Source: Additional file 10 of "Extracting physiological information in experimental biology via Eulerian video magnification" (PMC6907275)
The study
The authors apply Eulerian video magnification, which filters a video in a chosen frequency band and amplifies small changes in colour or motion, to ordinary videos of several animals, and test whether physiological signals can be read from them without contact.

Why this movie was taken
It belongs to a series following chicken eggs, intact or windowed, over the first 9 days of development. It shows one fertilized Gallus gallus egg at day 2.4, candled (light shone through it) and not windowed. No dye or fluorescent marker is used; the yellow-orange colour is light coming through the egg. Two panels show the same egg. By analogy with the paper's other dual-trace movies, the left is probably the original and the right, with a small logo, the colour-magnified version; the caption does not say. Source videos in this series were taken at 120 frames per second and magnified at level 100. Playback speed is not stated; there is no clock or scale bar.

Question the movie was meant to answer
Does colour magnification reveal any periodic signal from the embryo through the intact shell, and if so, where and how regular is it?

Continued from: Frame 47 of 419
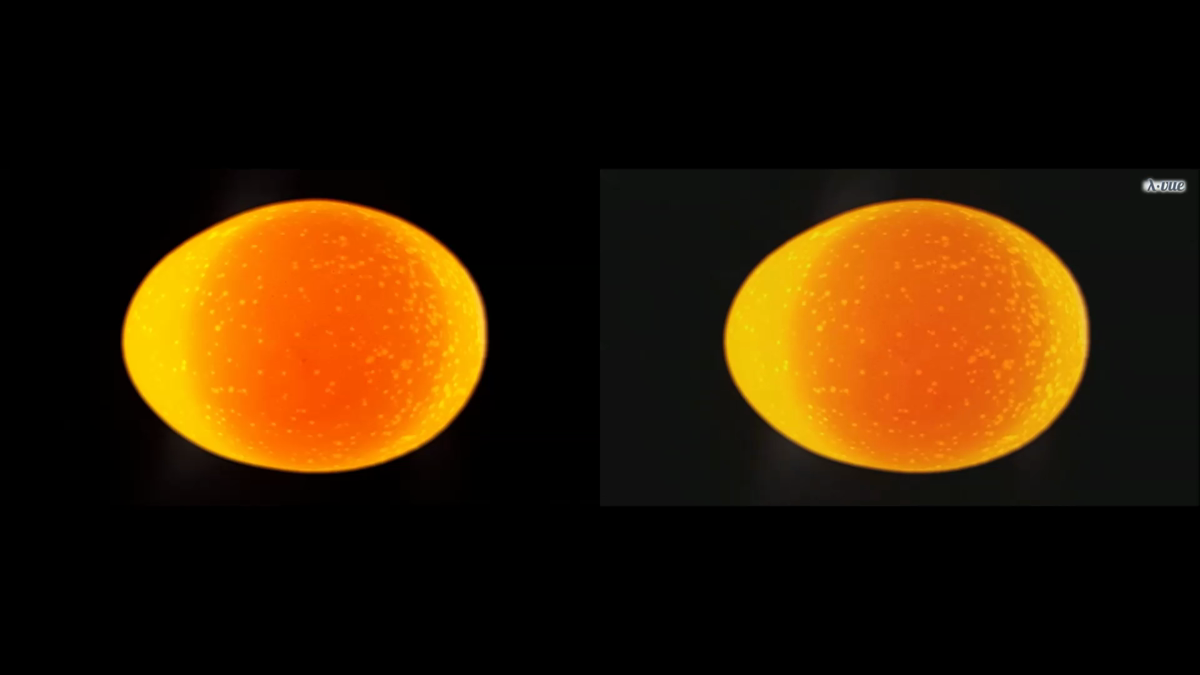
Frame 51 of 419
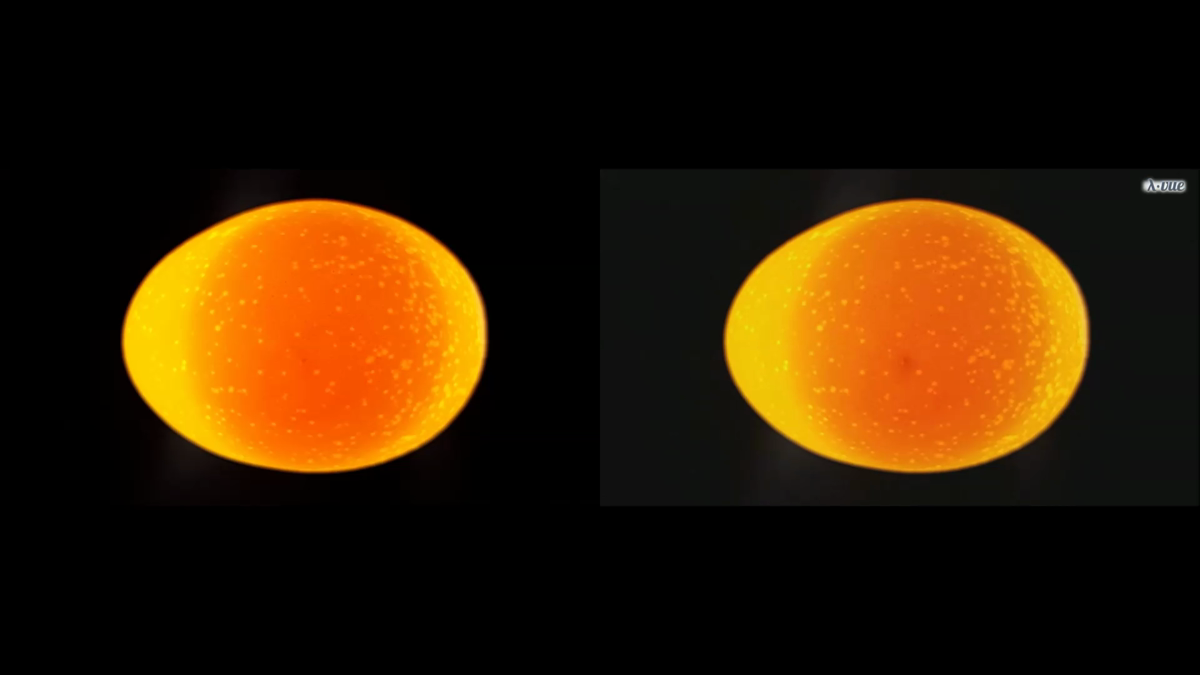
The embryo's heart has probably refilled on schedule. In the magnified panel, the heart site still matches the yolk one frame into the interval, shows a faint dark core at the second, deepens at the third and stays dark at the end, with a diffuse redder fringe. Blood returning through the vitelline veins would fill the tubular heart and raise haemoglobin absorption there. The fringe may be blood in adjoining vessels, or simply heart contrast blurred by light scattering in albumen and shell. The shell specks stay steady, and the other panel barely changes.

The last three darkenings began near frames 25, 37 and 49, about 12 frames apart, or 2.5 per second at an assumed 30 frames per second, plausible for this age. No whole-picture refresh has followed that rhythm; the only one since the opening step came at frame 31. Each darkening is also deeper than the one before. A strengthening heartbeat is one reading, but gradual build-up of the magnification filter, as in this study's human pulse recording, is likelier. No wave of blood is resolved across the area vasculosa.

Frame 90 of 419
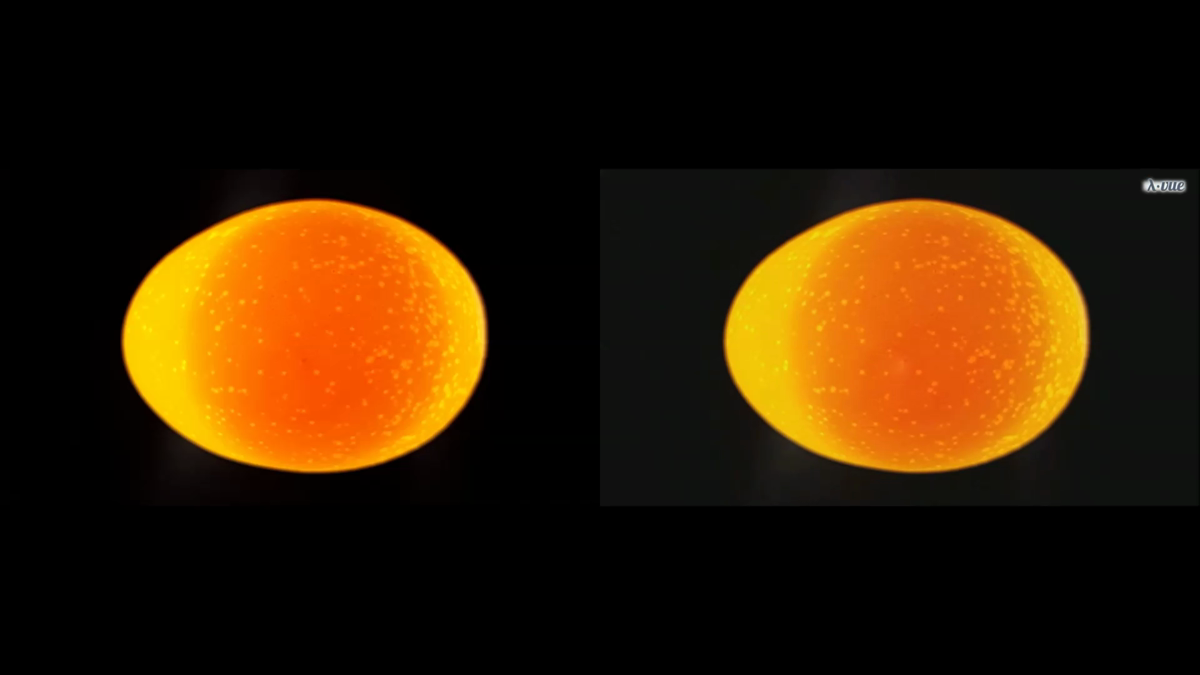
The embryo's heart has probably gone through three more beats, and its signal grows with each one. In the magnified panel the heart site is darkest near frames 63, 75 and 86; the last cycle is pale at 78 to 81, dark from 84 to 87, fades within two frames and is pale at 90. Haemoglobin-rich blood entering and leaving a chamber would do this. Most of the shell stays steady, and no blood wave is resolved in the area vasculosa.

The swing from pale to dark is nearly twice that at frame 51, while the spacing stays at 11 to 12 frames, 2.6 per second at an assumed 30. A heart strengthening this much within about a second is unlikely, so the growth is probably the filter still building up and should not be read as stronger contraction. A tiny dark point persists beside the pale patch, so blood may pulse next to a fixed mark. Calling dark "full" remains an inference: atrium and ventricle fill in alternation, and filtering can shift phase.

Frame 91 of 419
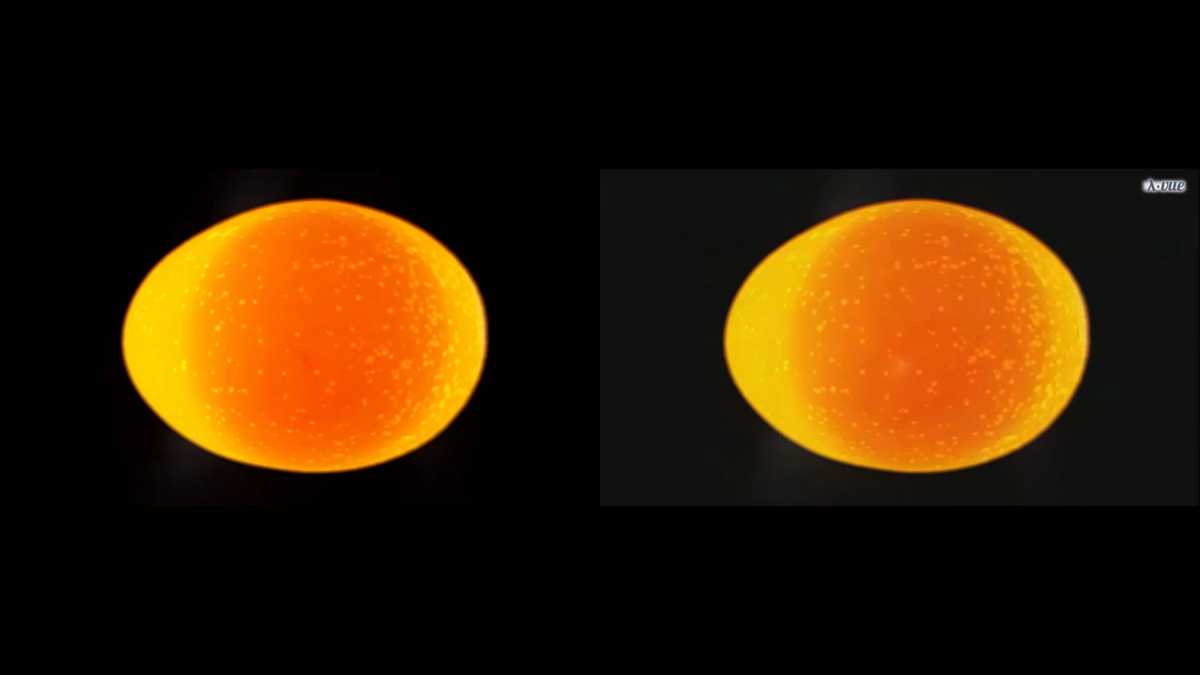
The embryo's heart stays in its pale, probably emptied phase. In the probably magnified panel, the patch remains lighter than the surrounding yolk at the same site, with no returning dark core. One frame, about 33 milliseconds at an assumed 30 per second, is too short for refilling to show.

The small mark at the heart site softens in the probably unmagnified panel, while fine texture and tint shift across the yolk shadow and toward the pointed end. A change so widespread in one step is more likely an encoder refresh than blood moving through the area vasculosa. It resembles the step at frame 31, so that abrupt fading was probably partly encoding and should not be used to time a beat.

The site was dark just before that earlier step but already pale before this one. A refresh at the same phase sixty frames apart should not do both, which mildly supports an independent heart rhythm.

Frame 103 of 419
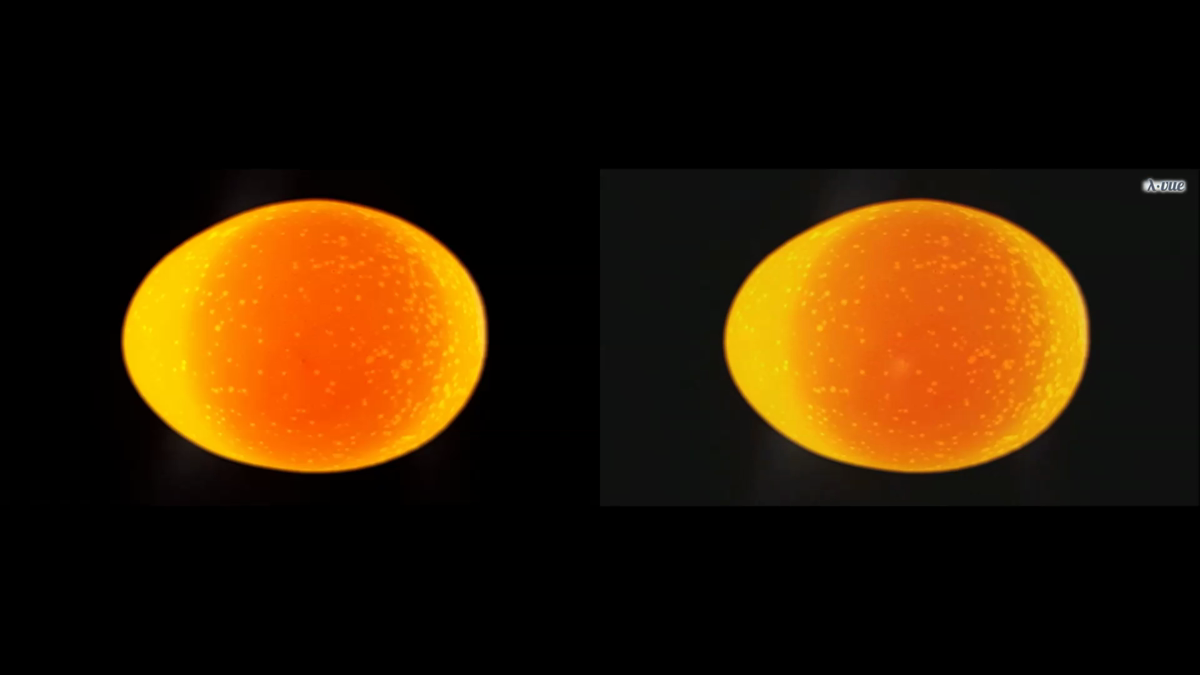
The embryo's heart has probably completed one full beat, filling and emptying once to return to the pale phase it started from. In the magnified panel, the heart site is less pale by frame 93, faintly dark at 95, strongly dark at 97 and 99, nearly matched to the yolk at 101 and pale again at 103. Haemoglobin-rich blood entering and then leaving a chamber would do this. The dark phase also recurs 11 to 12 frames after the last one, so the rhythm has held, at about 2.6 per second if playback is 30 frames per second.

The small mark in the other panel is crisper at the end than at the start, although the magnified site is equally pale both times. Sharpening of that mark therefore does not set the dark phase, which further favours blood over encoding. The shell specks hold still and no wave of blood is resolved in the area vasculosa. The similar rise and fall may partly reflect band filtering, so contraction and filling times cannot be read from it.

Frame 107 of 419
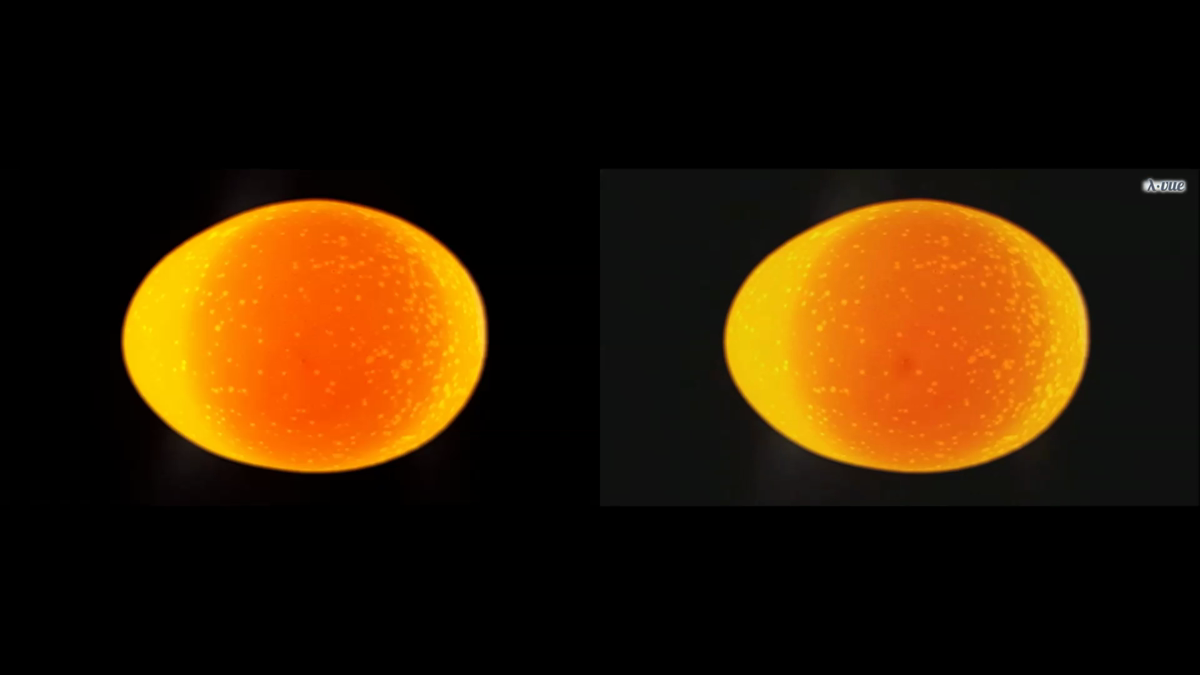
The embryo's heart has probably refilled again, carrying the rhythm into another beat. In the magnified panel, the heart site stays pale for one more frame, matches the yolk at 105, shows a tiny dark core at 106 and is a dark red spot with a diffuse fringe by 107. Haemoglobin-rich venous blood entering the chamber would raise absorption this way. The shell specks hold still, the other panel barely changes, and no wave of blood is resolved in the area vasculosa.

Similar dark cores began near 49 and 106, and five darkenings separate them, so the mean cycle is about 11.4 frames, or 2.6 per second at an assumed 30. Whole-picture refreshes come only every 30 frames, so encoding does not set this rhythm. The tiny dark core lies slightly to one side of the former pale centre because the fixed mark, also present in the unamplified panel, shows first; the diffuse darkening around it is the part that reports blood.

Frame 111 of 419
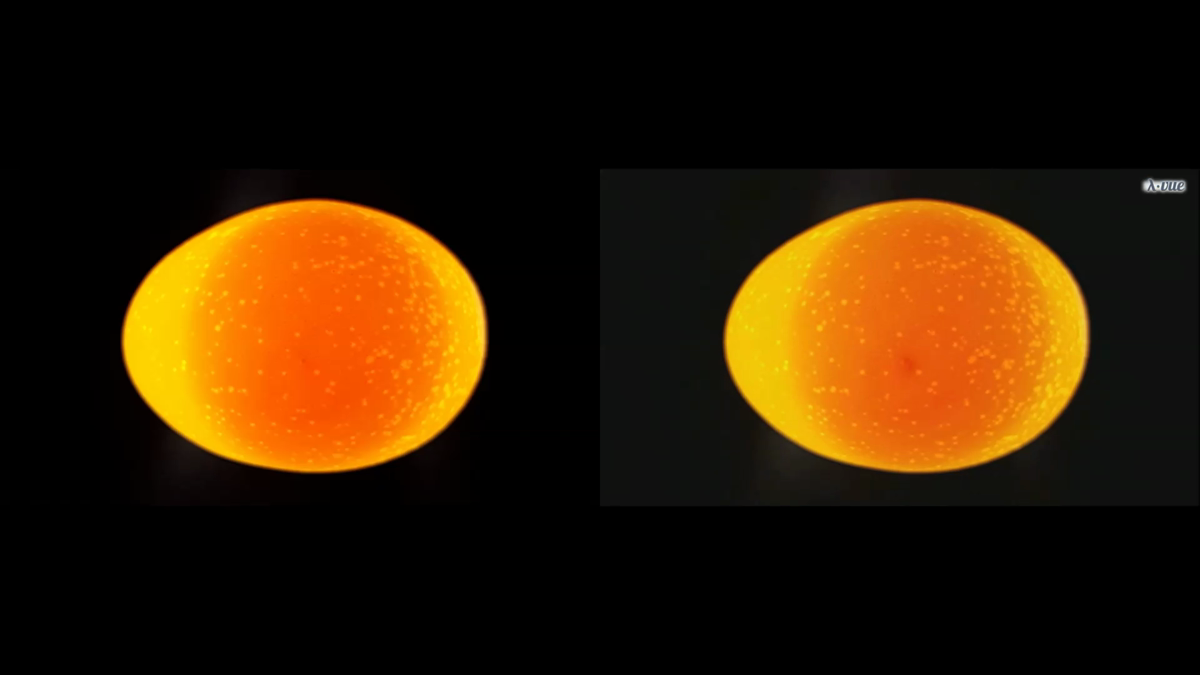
The embryo's heart probably reaches its fullest point and starts to empty. In the magnified panel, the heart site deepens and widens from frame 107 to 109, stays near its maximum at 110, then shrinks and fades at 111. It looks brownish while darkening and redder as it begins to fade, because red light recovers slightly before shorter wavelengths; the shorter wavelengths dim more strongly, as haemoglobin absorption predicts, but the lag between the two may come from wall movement or from unequal colour amplification. This maximum follows the dark phase at 97 to 99 by about 11 to 12 frames, consistent with the rhythm so far.

The fading looks uneven: at 111 the remaining dark core is a small oblique streak toward the blunt-end side of the earlier spot, while nearby shell specks stay in place. Blood may be leaving one part of the looped tube before another. In other work, the ventricular tube at this stage contracts as a wave travelling from inflow to outflow (PMC6463132). Scattering in the shell, a fixed mark and compression still make this direction a guess. No matching blood wave is resolved in the area vasculosa, and the other panel barely changes.

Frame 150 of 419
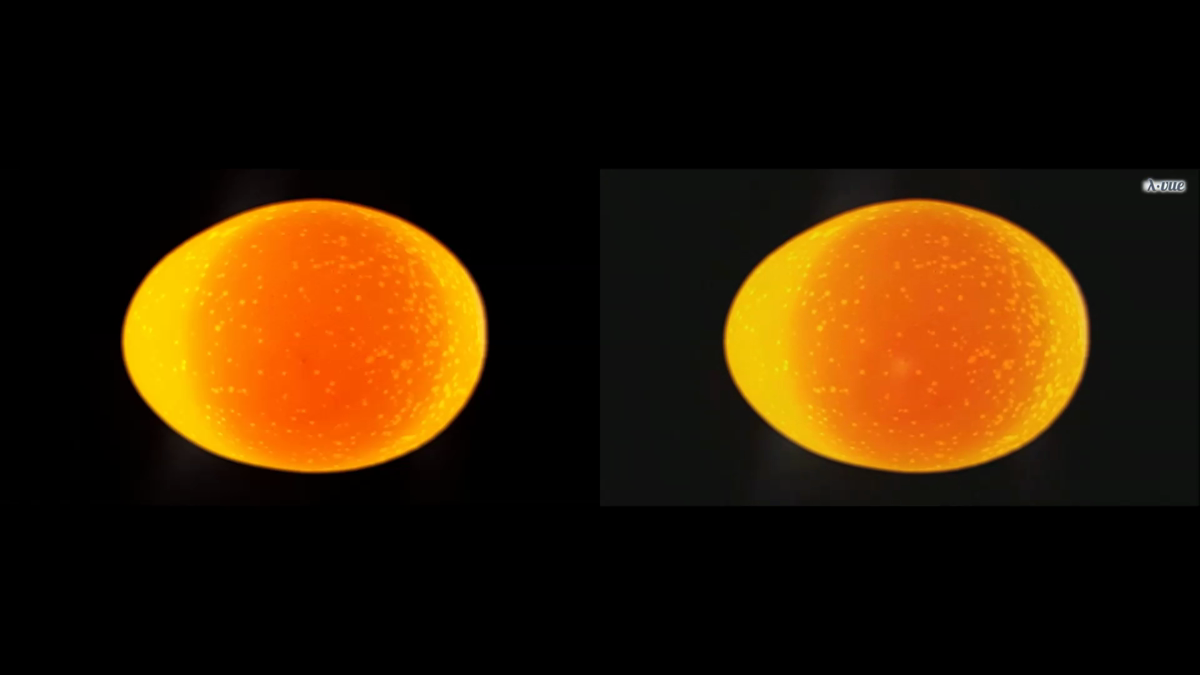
The embryo's heart is probably still beating at the same site and rate, with no sign of slowing. In the magnified panel, the last cycle runs from pale at frame 138 to a tiny dark core at 141, darkest near 144, mostly faded by 147 and pale again at 149 to 150, as haemoglobin-rich blood entering and leaving a chamber would produce. Dark phases fall near 109, 121, 132 and 144, so each of these three beats lasts 11 to 12 frames, or 2.6 per second at an assumed 30. Their depth has stopped growing since about frame 121, as expected once the magnification filter has built up; the level now reached is the better guide to a steady beat.

The uneven fading seen at 111 recurs: paling starts toward the pointed end while the blunt-end side stays darker at 147. That suits a contraction travelling along the heart tube, or neighbouring chambers filling in turn, although a fixed mark could contribute. The shell specks stay put, and no blood wave is resolved in the area vasculosa.

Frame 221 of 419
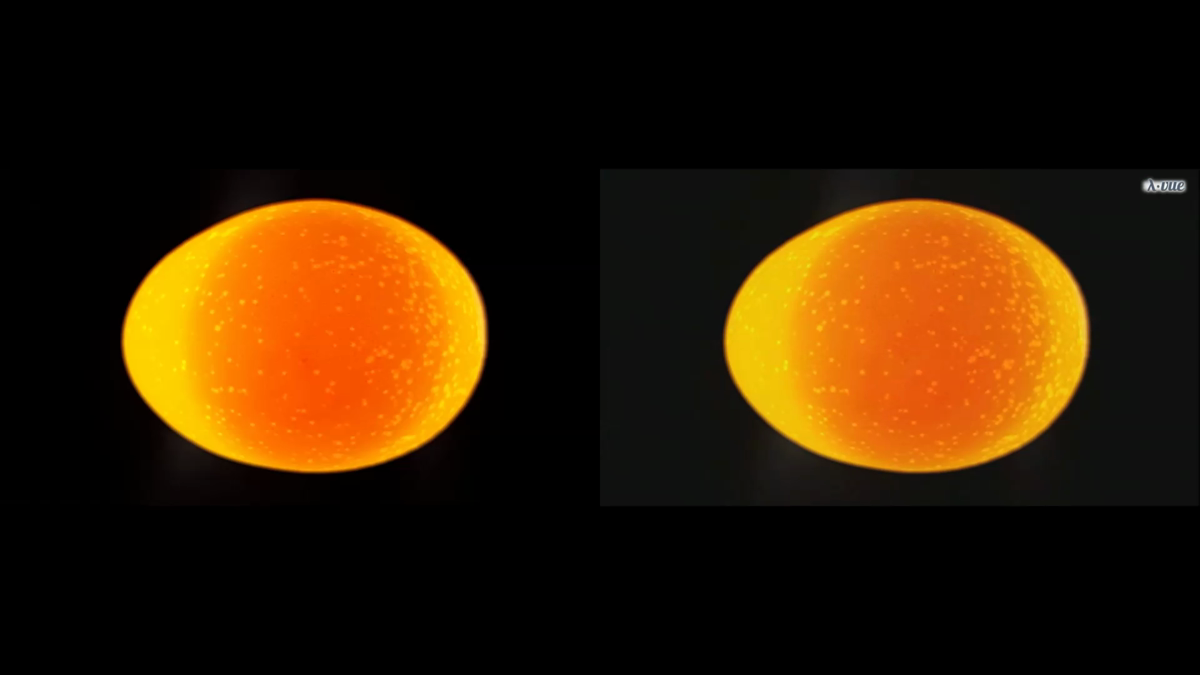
The embryo's heart is probably still beating steadily at the same site, with no clear change in rate or strength. In the probably magnified panel, the last cycle starts near yolk tint at frame 209, gains a dark core at 211, is darkest near 213, shrinks to a redder remnant at 215, is pale from 217 to 219 and blends with the yolk again by 221. Haemoglobin-rich blood filling and leaving a chamber would do this, so the present blank site is a mid-cycle phase, not a stopped heart.

Darkest phases near 144 and 213 are about 69 frames apart. Six beats give about 11.5 frames each, 2.6 per second at an assumed 30, whereas five or seven would not fit the cycle seen directly. The remnant at 215 again lies toward the blunt end, while paling is centred slightly toward the pointed end. That repeat favours sequential emptying along the heart tube, though a fixed mark could contribute. No blood wave is resolved in the area vasculosa.

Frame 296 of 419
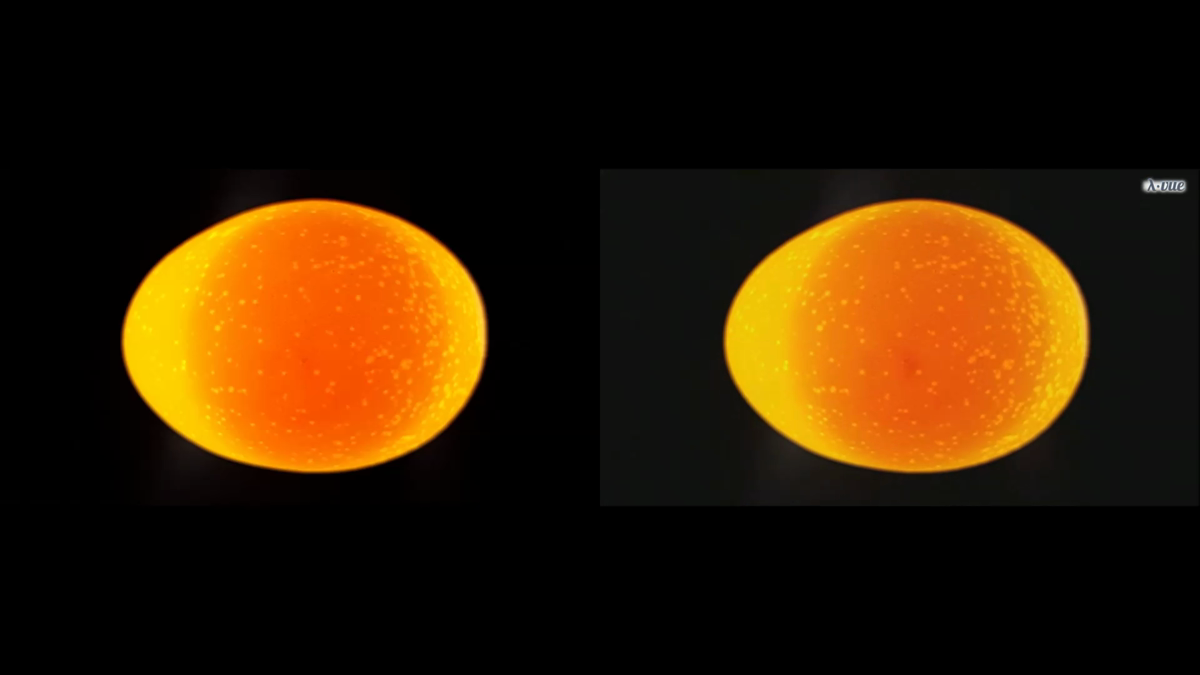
The embryo's heart is probably still beating at the same site and pace, with no lasting change in the tissue. In the magnified panel, the heart site fades at frames 284 to 285, is palest near 287 to 288, matches the yolk at 290, darkens to a maximum around 293 to 295 and fades again at 296. That is 11 to 12 frames between matching phases. Darkest phases near 213 and 294 are seven beats apart, about 11.6 frames each, or 2.6 per second at an assumed 30, as before.

The cycle is symmetric: the site is darkest at 282, palest six frames later and darkest again six frames after that. A real heart need not fill and empty at equal speeds, and narrow-band filtering turns any beat shape into a smooth wave, so contraction and filling times cannot be taken from it. The fading remnant again lies toward the blunt end, and at 285 to 286 the pointed-end side is already pale while the blunt-end side is still dark, which supports sequential emptying. No blood wave is resolved in the area vasculosa.

